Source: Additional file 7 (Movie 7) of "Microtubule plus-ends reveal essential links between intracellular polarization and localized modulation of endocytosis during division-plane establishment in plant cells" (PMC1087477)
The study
The authors film living tobacco BY-2 suspension cells carrying fluorescent microtubule markers by confocal microscopy, to study how microtubules running through the cytoplasm take part in setting the plane of division.

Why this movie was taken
It is the drug-treatment part of a set on cells preparing for mitosis. The cell expresses GFP-AtEB1 (green), which marks growing microtubule plus ends, and is stained with FM4-64 (red), a membrane dye used here to label endocytic vesicles. It is treated with oryzalin, a herbicide that depolymerizes microtubules (10 µM in the methods). The view is a magnified part of one cell. Three panels appear to show the same area: green left, red middle, merge right. Real time is about 7 min, played 80 times faster; no clock or scale bar is visible in the two frames checked. It is not stated when oryzalin was added relative to the first frame.

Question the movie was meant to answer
What happens to the GFP-AtEB1 signal and to the FM4-64-labelled vesicles over time in oryzalin?

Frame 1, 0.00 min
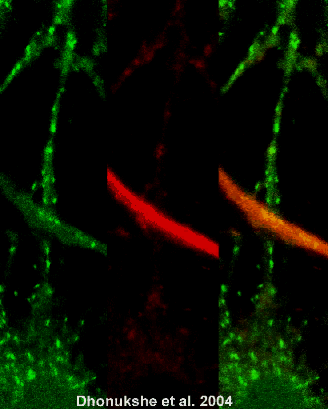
Two neighbouring tobacco cells meet here at a shared wall, where FM4-64 strongly labels their closely apposed plasma membranes. The dark spaces are probably vacuole, crossed by thin cytoplasmic strands. The smooth, domed region in the lower cell is probably its nucleus, surrounded by EB1-rich cytoplasm. In plant cells preparing to divide, such strands link the nucleus to the cortex and carry microtubules, actin and organelles. EB1 binds the growing ends of microtubules, so each comet reports a polymerizing end, while FM4-64 enters from the plasma membrane by endocytosis and marks internal vesicles.

Oryzalin binds tubulin dimers and blocks their addition, so dynamic microtubules shrink without being replaced. The test is whether EB1 then loses its comets, and whether the vesicles keep their place and movement without microtubules or depend on them.

At this moment many microtubules still appear to be growing: discrete EB1 spots line the strands in both cells and crowd around the presumed nucleus. Either the drug has only just arrived or it has not yet taken full effect. Dimmer FM4-64 bodies lie along the same strands and in the perinuclear cytoplasm, so endocytosed membrane has already reached the cell interior. Sharing a strand does not show that the vesicles ride on microtubules, since actin runs there too, and one frame cannot show movement.

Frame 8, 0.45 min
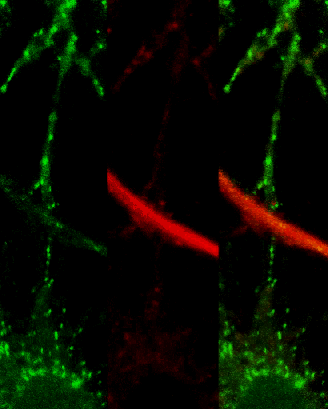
Microtubules are still polymerizing in both cells, so oryzalin has not yet visibly stopped tubulin addition. EB1 spots remain crisp but occupy new positions along the strands, as expected if ends keep growing, pausing and being replaced. The picture is held still until the last step, so this is one jump and gives no growth rate. EB1 now outlines the upper edge of the presumed nucleus more sharply, with short streaks fanning outward from it. In plant cells the nuclear surface nucleates microtubules, so this probably marks ends growing from it toward the strands.

The diffuse EB1 along the shared wall and in the lower cytoplasm has dimmed while comets persist; a small focus or brightness change could explain this, so I would not call it drug action.

Endocytosed membrane has also rearranged: the FM4-64 cluster midway along the upper cell's long strand has given way to a fainter string of bodies. The vesicles are therefore probably still mobile, though their track, actin or microtubule, remains open.

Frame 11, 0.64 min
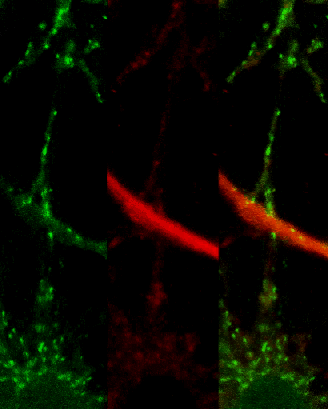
Growing microtubule ends are thinning out along the strands while persisting around the presumed nucleus. In the lower cell, the file of EB1 spots between the shared wall and the nucleus breaks up and is almost gone by the end, yet faint FM4-64 still traces that path, so the strand itself probably remains. EB1 is also sparser in the upper cell's strands. This could be oryzalin beginning to limit tubulin addition, with long runs in thin strands failing before the dense perinuclear array. However, a strand carries few microtubules and drifts through focus, so normal turnover could look the same.

Diffuse EB1 along the wall has brightened again, supporting a focus or brightness cause for its earlier dimming.

FM4-64 bodies gather into a swelling of cytoplasm at the base of the lower strand, with EB1 spots appearing there last. Endocytosed membrane is thus still being redistributed where few growing ends are visible, although stable microtubules, which EB1 would not mark, or actin could carry it.

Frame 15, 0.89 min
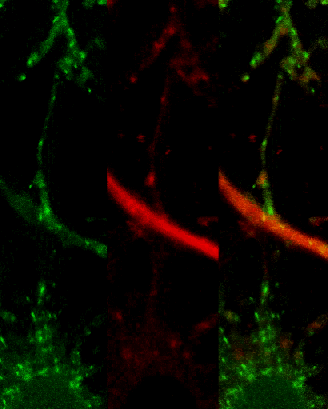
Growing microtubule ends are scarcer in the gap beneath the shared wall, while growth near the presumed nucleus continues undiminished. In the lower cell, the last clear EB1 spot just beneath the wall is gone by 0.76 min, and faint FM4-64 still traces the strand. EB1 spots remain plentiful around the nucleus and form a tapering column toward the strand. The upper strand carries somewhat fewer comets, against fainter, smoother EB1. This need not be oryzalin: in an untreated pair of cells from the same study, comets in such strands also come and go while those at the nucleus persist. A thin strand holds few microtubules, so ordinary turnover or drift through focus can empty it, whereas nucleation sites at the nuclear surface keep supplying new ends there.

Endocytosed membrane keeps moving. The FM4-64 cluster at the base of the lower strand disperses, and what is probably a single body on the upper strand shifts toward the wall, enlarging within a small cytoplasmic swelling that also holds diffuse EB1. Bulk cytoplasmic flow, probably actin-driven, could carry both. The upper cell's branched strands also rearrange, so the strands themselves remain mobile.

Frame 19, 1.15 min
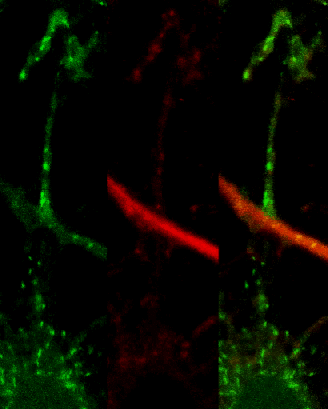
Microtubules are growing again across the gap between the presumed nucleus and the shared wall. The lower cell's EB1 spots first flank the perinuclear column, then by 1.02 min reach almost to the wall, where several remain at 1.15 min. The loss beneath the wall was therefore temporary, as expected of normal turnover or of strands drifting through focus. The spots are scattered over a width rather than in one file, so they probably follow several fine strands. The sequence suggests growth outward from the nucleus, but I cannot match individual comets between frames. Tubulin addition is evidently not yet blocked.

In the upper cell, the cytoplasmic swelling near the wall flattens and its FM4-64 body is lost from view by 1.02 min. The strand straightens, with EB1 concentrating at its wall end and small FM4-64 bodies strung along it. Endocytosed membrane thus keeps redistributing, but with growing microtubules still present, this cannot tell whether it needs them.

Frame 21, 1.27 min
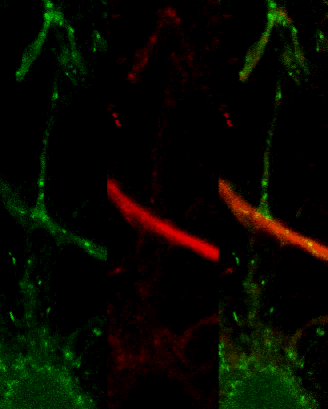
Microtubule growth continues, but comets become fewer in the nucleus-to-wall column. At 1.21 min EB1 spots still fill the column and sharply line the presumed nuclear edge; by 1.27 min the column holds mostly diffuse EB1, and the perinuclear spots are fewer and softer. Several crisp, elongated comets remain beside it, roughly parallel to its axis, probably in strands too fine to resolve. Elsewhere, EB1 comets lengthen when ends grow faster, so these argue against a complete block, although movement during scanning could also stretch them. The loss takes one frame step, and an earlier similar loss reversed, so focus or turnover could explain it as well as oryzalin.

Endocytosed membrane remains mobile. An FM4-64 body just beneath the wall brightens at 1.21 min and is gone at 1.27 min, when a bright pair appears in the upper cell, away from the visible strands. The pair could be one body caught moving during the scan. Its carrier is unresolved; actin-driven streaming is plausible.

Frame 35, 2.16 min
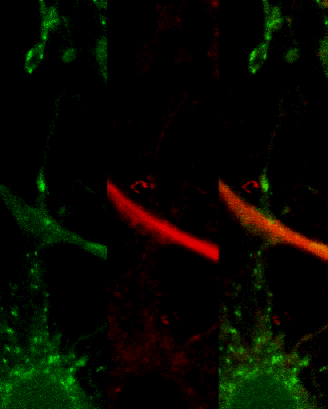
Microtubule growth is still vigorous in the lower cell, so oryzalin has not stopped tubulin addition there. Elongated EB1 comets radiate from the presumed nuclear edge at 1.59 min, and a side strand fills with a file of comets until 1.85 min, then largely empties. The nucleus-to-wall column loses most spots by 1.72 min, but they reappear from its nuclear end and nearly reach the wall by 2.04 min. The thinning at 1.27 min was therefore temporary. These returns fit successive outgrowth from perinuclear sites, though strands drifting through focus could contribute.

The upper cell's long strand differs: its beaded EB1 shrinks toward the wall and collects in a small, smoother swelling, leaving a faint thread that FM4-64 still traces. Local microtubule loss is possible, but cytoplasm draining or drifting out of focus would look similar.

FM4-64 bodies keep changing position; a curled one appears beside that swelling at 2.16 min, probably a membrane body caught moving during the scan. Endocytosed membrane thus remains mobile, its carrier unresolved.

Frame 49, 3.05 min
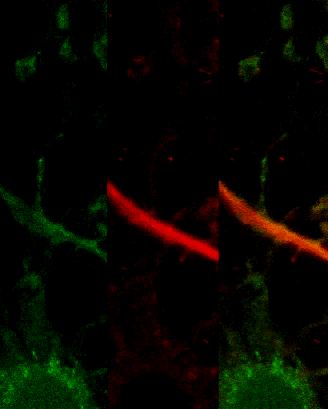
Microtubule growth now fails over a wider area, and this is the strongest sign so far of oryzalin limiting tubulin addition. In the lower cell, the outer comets of the nucleus-to-wall column are lost by 2.48 min. A few reappear at 2.61 min, but from 2.74 min the column holds mostly diffuse EB1, with only occasional spots, while the remaining comets draw back to the nuclear edge. EB1 without growing ends to bind would spread through the cytosol like this. The upper cell's distant cytoplasmic pockets also lose their crisp spots by 3.05 min. The column and nuclear outline stay visible, so a focus shift alone is less likely, though softer images may hide some comets and earlier losses reversed.

The cytoplasm and endocytosed membrane keep moving. FM4-64 bodies appear at new sites around the upper strand, and a swelling carrying both FM4-64 and EB1 builds against the upper side of the wall. Movement despite sparse growing ends fits actin-driven transport, but surviving non-growing microtubules would be invisible here.

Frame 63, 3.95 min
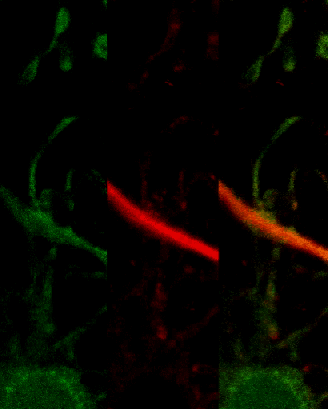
Microtubule growth is now failing at the nuclear edge too, its last stronghold. Crisp EB1 comets still crown the presumed nucleus at 3.18 min, but most are gone by 3.37 min, and only isolated spots remain at 3.95 min. EB1 meanwhile fills the strands of both cells rather smoothly, as expected when it stays in the cytosol without growing ends to bind. Unlike the earlier losses, this one has not reversed, and the strands stay visible, so oryzalin starving the ends of tubulin is now the best explanation. Slight defocus could still hide some comets.

The strands themselves survive and keep remodelling. The nucleus-to-wall column narrows into separate strands, the upper strand bows, and a cytoplasmic swelling forms at its base by 3.82 min. Actin probably sustains this.

FM4-64 bodies still change position, and by 3.82 min larger ones lie along the lower strand. Endocytosed membrane is therefore not simply frozen, but its clustering could reflect altered transport or just cytoplasm gathering there.

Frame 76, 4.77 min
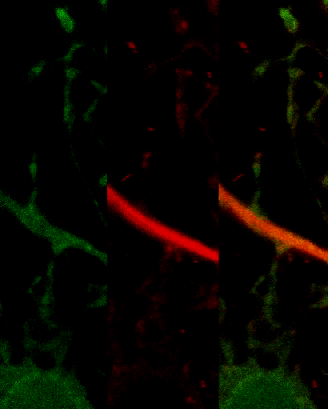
Microtubule growth has now all but stopped in both cells. A few faint EB1 spots dot the presumed nuclear edge until about 4.33 min; by 4.77 min only a thin, faintly dotted rim is left, little brighter than the nuclear interior, whose own EB1 level has hardly changed. The strands are sharply outlined at 4.77 min yet carry no clear comets, which weakens the defocus explanation and fits oryzalin withholding tubulin from the ends. Non-growing microtubules could remain unseen.

Strand remodelling does not need that growth. The upper cell's bowed strand breaks up by 4.33 min, leaving a stub on the wall, while a new strand extends from a distant cytoplasmic pocket by 4.65 min and then thickens. The nucleus-to-wall column joins the wall through one arm and is an open, irregular mesh at 4.77 min; how fast it thinned is uncertain, because video compression clears faint haze abruptly at that moment. Actin probably drives this, since actomyosin is thought to form and move such strands in plant cells (PMC4411111), perhaps with less restraint from microtubules.

The larger FM4-64 bodies on the lower strand disperse, so their clustering was temporary, and others appear in the upper cell. Endocytosed membrane thus still moves with almost no growing ends.

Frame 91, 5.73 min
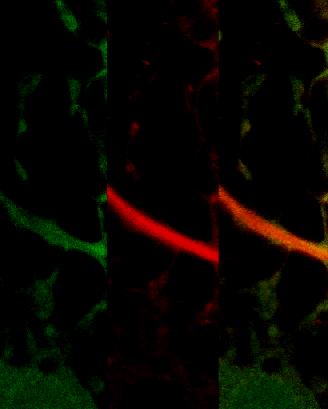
Microtubule growth stays shut down. EB1 remains smooth along the strands of both cells, and by 5.73 min even the faint dotted nuclear rim still visible around 4.96 min has blended into an even signal over the presumed nucleus, with no clear comets. A loss this long, in strands that remain visible, fits oryzalin keeping tubulin from the ends, leaving EB1 diffuse.

The cytoplasm keeps remodelling. In the upper cell, the swelling above the wall stub moves off the wall, splits into two beads by 5.22 min, and the beads separate along a thin, bending thread. Farther along the wall, another strand becomes attached by 5.60 min, with cytoplasm gathering at its foot. The lower cell's column draws into a swelling as its arm to the wall thins, leaving barely a thread. Actomyosin and membrane tension are probable drivers.

FM4-64 travels with these beads, suggesting membrane carried in bulk cytoplasm, while separate bodies and streaks still appear at new sites. Endocytosed membrane thus moves without detectable microtubule growth, although normal, directed transport is not shown.

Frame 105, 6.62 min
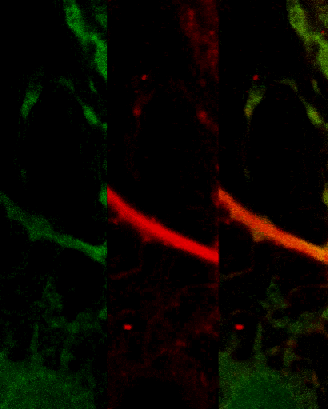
Microtubule growth does not recover: EB1 stays diffuse in both cells, without clear comets at the nuclear edge or in the strands, as expected while oryzalin keeps tubulin from the ends.

The cytoplasm is now gathering into thicker masses. In the upper cell, distant strands swell into a broad mass by 6.17 min, carrying EB1 and FM4-64 together. A strand reaching toward the wall at 5.85 min then shortens into a bead, while the upper beads on the thread merge into a teardrop and the lower one fades. Membrane tension and actomyosin could do this, though drift through focus could contribute. In the lower cell, the nucleus-to-wall column breaks down into fainter patches and short fingers, while a thin, FM4-64-rich strand dips from the wall and bends away.

One bright FM4-64 body appears near the nucleus at 6.11 min, lingers there until 6.36 min, then moves toward the wall by 6.49 min. Vesicle motion thus outlasts visible microtubule growth, but since this body lies in a nearly EB1-free space, it could be drifting in the vacuole or riding an unresolved actin strand.

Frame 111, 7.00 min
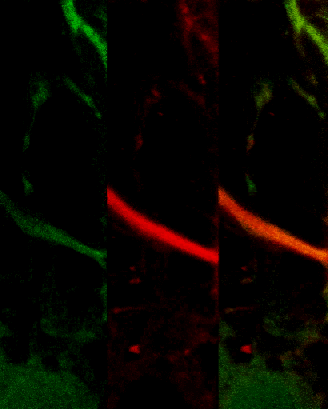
Microtubule growth remains shut down to the end: EB1 stays diffuse in the cytoplasm and over the presumed nucleus, with no clear comets, as expected with oryzalin holding tubulin from the ends.

Cytoplasm still moves between strands. In the upper cell, the teardrop sends a bead down its thread by 6.81 min, another small mass gathers nearer the wall, and the broad distant mass thins into a smooth, forked strand. The swelling on the lower side of the wall flattens. Actomyosin and membrane tension are probable drivers, since no microtubule growth is detectable. Fine FM4-64-lined strands in the lower cell shift and fade, while the nucleus-to-wall column grows fainter still.

The bright FM4-64 body moves toward the nucleus by 6.81 min, partly back, then nucleusward again. This wandering favours passive drift, perhaps in the vacuole, over steady transport. Other bodies appear beneath the wall. Endocytosed membrane therefore outlasts EB1 comets and remains mobile, but its carrier, and any contribution from surviving non-growing microtubules, stays unresolved.

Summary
Thin cytoplasmic strands cross the vacuoles of two neighbouring cells, and in the lower cell they link the presumed nucleus to the shared wall. Growing microtubule ends carry EB1 comets along these strands, while FM4-64 marks endocytosed membrane in the same cytoplasm. Oryzalin binds tubulin dimers and stops their addition (PMC8027333).

Until about 2.2 min microtubules kept growing. Comets thinned several times but returned, apparently outward from the nucleus, so those early losses were probably turnover or focus. From 2.5 to 3.05 min growth failed in the nucleus-to-wall column and the distant strands. At the nuclear edge EB1 fell from about twice the nuclear interior at 3.0 min to 1.5 times by 3.3 min; by 4.77 min only a faint dotted rim was left, and EB1 stayed diffuse until 7.00 min.

The cytoplasm kept remodelling: strands bowed, broke, beaded and formed anew, while the nucleus-to-wall column thinned and largely faded. FM4-64 bodies stayed visible and kept changing position. Actomyosin and membrane tension probably drove this.

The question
Partly answered. GFP-AtEB1 changes from discrete comets (0.00, 0.89, 2.16 min) to smooth cytoplasmic signal (4.77, 7.00 min), and this does not reverse. An untreated pair with the same two markers, filmed for 20 min in the study's Movie 6, keeps its comets to the end, so turnover or prolonged imaging is an unlikely cause. The time of oryzalin addition is unknown, so the delay cannot be given.

FM4-64 vesicles persist and still move after comets disappear, both within strands and as separate bodies. Their motion therefore does not require detectable microtubule growth. Close to the upper side of the wall they become fewer after 5 min and none is detected in the last minute, while the untreated pair keeps them. This could mean less internalization, but the long strand there had also lost its contact with the wall. Whether motion becomes slower or less directed is unresolved, because vesicles cannot be followed reliably between frames. EB1 would not reveal surviving non-growing microtubules, and actin is unlabelled.

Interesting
1. Comets persisted longest at the nuclear edge. Nucleation sites there may sustain short regrowth as free tubulin falls, though denser microtubules could simply take longer to lose. Confidence is moderate. Timed oryzalin addition with tubulin and γ-tubulin markers, imaged in z-stacks, would separate these.

2. The nucleus-to-wall column dwindled after comet loss, while other strands kept forming and beading. Microtubules may stabilize the links that hold the nucleus in place, with actin remodelling strands generally. Confidence is low, since untreated strands also come and go, strands drift through focus, and compression removes faint signal in steps. Imaging actin and microtubules together, with oryzalin or latrunculin alone and combined, would test this.

3. The presumed nucleus came to look evenly filled with EB1 because the bright comets around it vanished, not because its interior gained signal: the interior brightened before 2.2 min, while comets were intact, and did not rise as they were lost. Untreated nuclei show a similar smooth signal. Released EB1 therefore seems not to accumulate in the nucleus. Confidence is moderate, since image brightness shifted early and out-of-plane cytoplasm may contribute. A nuclear marker and photobleaching of nuclear EB1 before and after treatment would test this.

